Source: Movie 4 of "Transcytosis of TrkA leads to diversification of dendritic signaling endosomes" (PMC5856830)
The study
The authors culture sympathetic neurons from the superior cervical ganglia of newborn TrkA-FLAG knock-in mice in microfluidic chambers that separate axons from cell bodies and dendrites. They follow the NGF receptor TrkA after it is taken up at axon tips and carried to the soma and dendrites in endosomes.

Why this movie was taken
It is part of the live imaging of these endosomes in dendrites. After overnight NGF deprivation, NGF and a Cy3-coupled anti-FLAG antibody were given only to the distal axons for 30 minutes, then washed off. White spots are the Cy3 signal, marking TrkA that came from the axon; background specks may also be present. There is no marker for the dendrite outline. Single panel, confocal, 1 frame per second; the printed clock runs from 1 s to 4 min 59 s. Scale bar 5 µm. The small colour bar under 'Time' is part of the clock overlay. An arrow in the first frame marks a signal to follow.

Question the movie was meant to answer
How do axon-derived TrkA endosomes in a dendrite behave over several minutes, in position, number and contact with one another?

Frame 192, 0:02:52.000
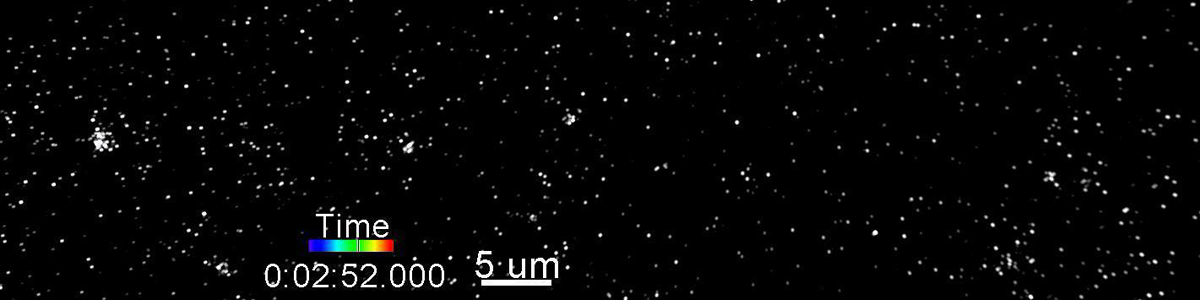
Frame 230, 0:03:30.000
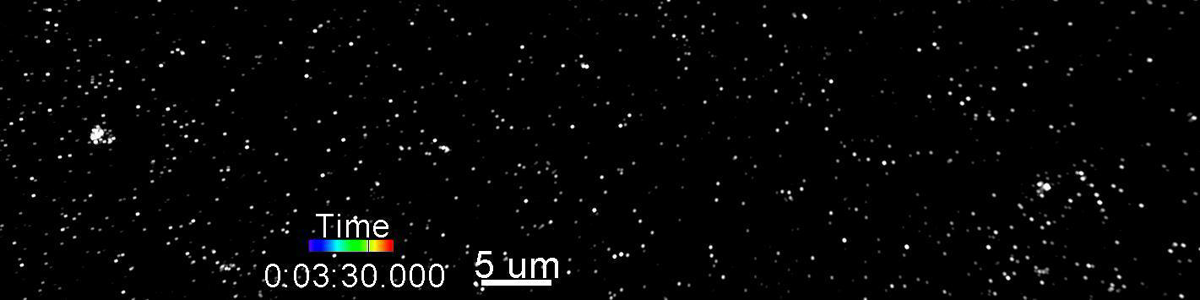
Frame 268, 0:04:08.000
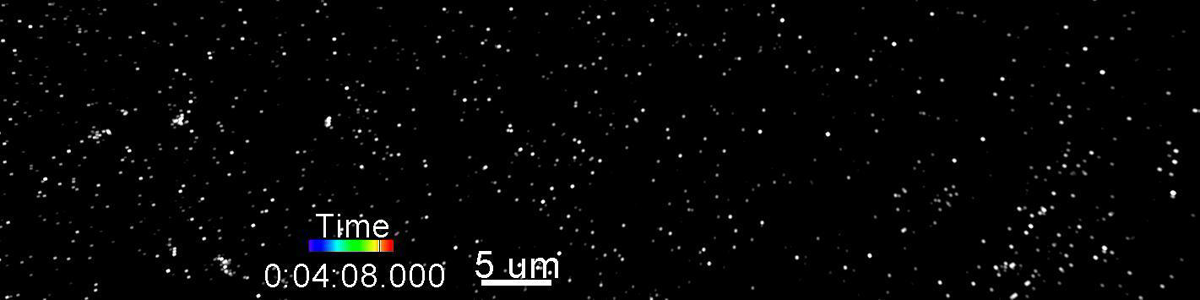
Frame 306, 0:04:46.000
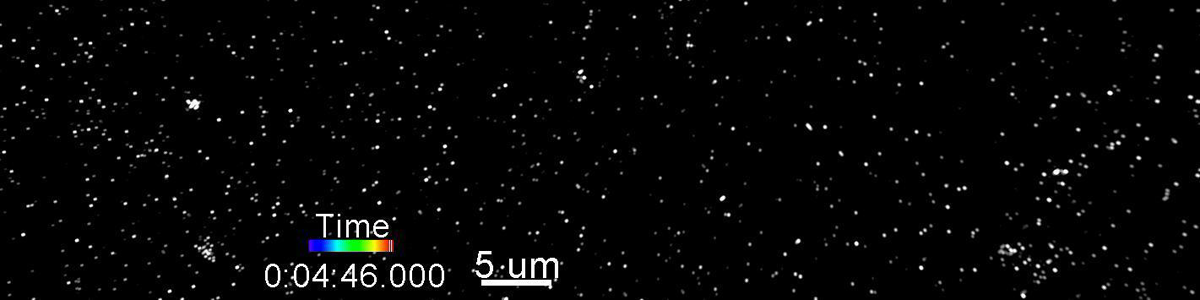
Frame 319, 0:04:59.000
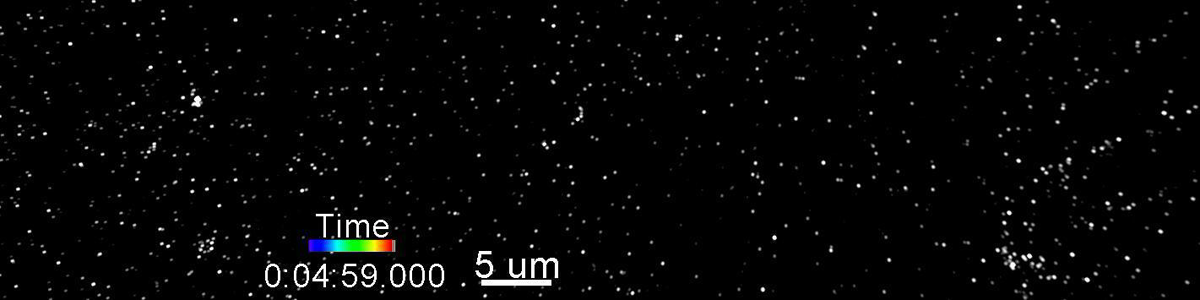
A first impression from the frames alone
One TrkA cargo parts, meets and parts again, with the pieces then going opposite ways. At 3:57 the bulk of the cluster moves outward. A smaller piece lags at 4:00-4:01, a single denser patch is seen at 4:02, and two patches with similar combined signal at 4:03. The front part then runs on while the rear slips back from about 7 to 5 µm. Near-conserved signal across a one-patch to two-patch step is what fission, or a tethered cluster pulled apart by opposing motors, would give. Clustered endosomes parting would look the same at this resolution, and the display looks saturated.

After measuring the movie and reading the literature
Two TrkA spots probably pass, not split
In one encounter in one nerve-cell dendrite, a dim TrkA spot caught up with a brighter one, overlapped it for one frame and seems to have come out ahead, so the two may simply have passed each other rather than one cargo splitting in two.

What would decide this, a membrane or content marker, a second colour or faster imaging, is not in the movie. Fission at 4:02 is therefore untested; what follows rests on one encounter.

TrkA endosomes taken up at axon tips reach the dendrites. Here a bright stationary cluster has already shed carriers. At 3:57 most of the rest leaves: the site falls from 149 to 59 units and a patch of 114 appears outside it. By 4:00 a dimmer patch lags behind. At 4:02 a single patch lies on the route and the lagging site is empty; at 4:03 there are two. The sums are 110, 115 and 111. The front one runs on at about 2 µm/s. The rear one slips from 6.7 to 4.6 µm from the origin for three seconds, then goes forward again. The first reader described this correctly, except that the opposite motion is brief.

The conserved sum does not show fission, because two overlapping endosomes give the same sum and a stationary cluster already varies by 15%. Brightness order tells more. Before contact the leader is bright and the follower dim; afterwards the rear is bright and the leader dim. The early leader differs from the later one (p=0.002) but not from the rear patch (p=0.39), and the rear patch alone holds its brightness for 56 frames. The simplest inference is that the follower overtook.

Several results speak against it. The leader dims to 57 just before contact. The follower is seen in only two frames. Overtaking needs 3.0 µm/s for two seconds, well above the paper's mean speeds. The leader would have to slow down for good. Finally, the same brightness test failed to give a usable answer in the one Movie 3 encounter where I tried it (0 of 1), near the display limit. I put overtaking at about 60%.

Meeting and parting as such is seen in 2 of 3 other movies, both of dendrites; rates were not counted.

The paper covers the kind. Movie 4 is titled 'Putative Fission Events'. The text warns that light microscopy cannot separate apposition from fusion, and says most endosomes pass unimpeded; an arrowhead in Fig 3F appears to mark the Movie 3 encounter as such a pass. Stills of Movie 4 end at 135 s, so this event is not shown.

The break-up at 3:57 may be fission or a cluster dispersing. What is left as new is the brightness order in a single event, which makes an ordinary passing more likely than a split.

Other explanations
1. Fusion or contact followed by fission or signal exchange, about 15%. For: one patch for one frame; sum conserved. Against: overlap predicts the same; the exit brightnesses match the entry ones, so no exchange is required.
2. No crossing: the leader stays leader, as clustered or tethered endosomes drawn by opposite motors, about 20%. For: positions and speeds need smaller changes (leader 218 to 226 while the follower stops), and frame 261 alone allows it. Against: it needs A to fall from about 88 to 47 and B to rise from about 44 to 76; no bridge is seen; reversals of the rear also occur without a partner (frames 287-295).
3. Focus loss, blinking or noise, about 5%. For: patches are thresholded specks and vary by about 15%. Against: both patches are followed for over 10 frames.
The earlier step at 3:57, where the bulk leaves about 55 units behind, is a separate matter: fission of one carrier or a cluster breaking up both fit, and neither is tested.

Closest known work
Nearest: PMC5856830 (source, opened). Same movie and preparation; already reports putative fission from a stationary carrier, merging and splitting, and frequent passing. Left as new: only the brightness order across this single later encounter.
PMC5811214 (passages opened): retrograde TrkA multivesicular bodies evolve into single-membrane vesicles in cell bodies, by EM; the passages read show no live splitting in dendrites.
PMC9845747 (passages opened, review): fusion, fission, bidirectional motion and tug-of-war of endosomes in general.
PMC5585371 (passages opened): dendritic endosomes carrying Nsg1/Nsg2; the passages read do not describe this.
PMC4021352, PMC10662051 (search openings only): opposing motors and fission; reversals without regulators.

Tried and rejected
Conserved sum as evidence of fission: overlap predicts the same, noise about 15%. Width of the 262 patch: 6.3 x 5.9 px v 2.7-8.5 px in x for the rear patch, inconclusive. Large log-likelihoods for crossing (34-68): discounted, since nearly all comes from frames 258-260 and a narrow assumed spread; replaced by permutation tests. Brightness order in Movie 3: left and right spots about 290-350 and 310-340 before contact, about 180-320 and 360-407 after, with the left one dividing again at 136; peaks near the display limit, so uninformative and not a validation. Movie 3's early arrowed meeting: not used because frames 33-54 contain repeated freeze-frames. Band total: too noisy. Origin of B (cluster or A's tail): undecidable. Bright dots on the 107-131 s track are partly the authors' moving arrow, so no speed was taken from them.

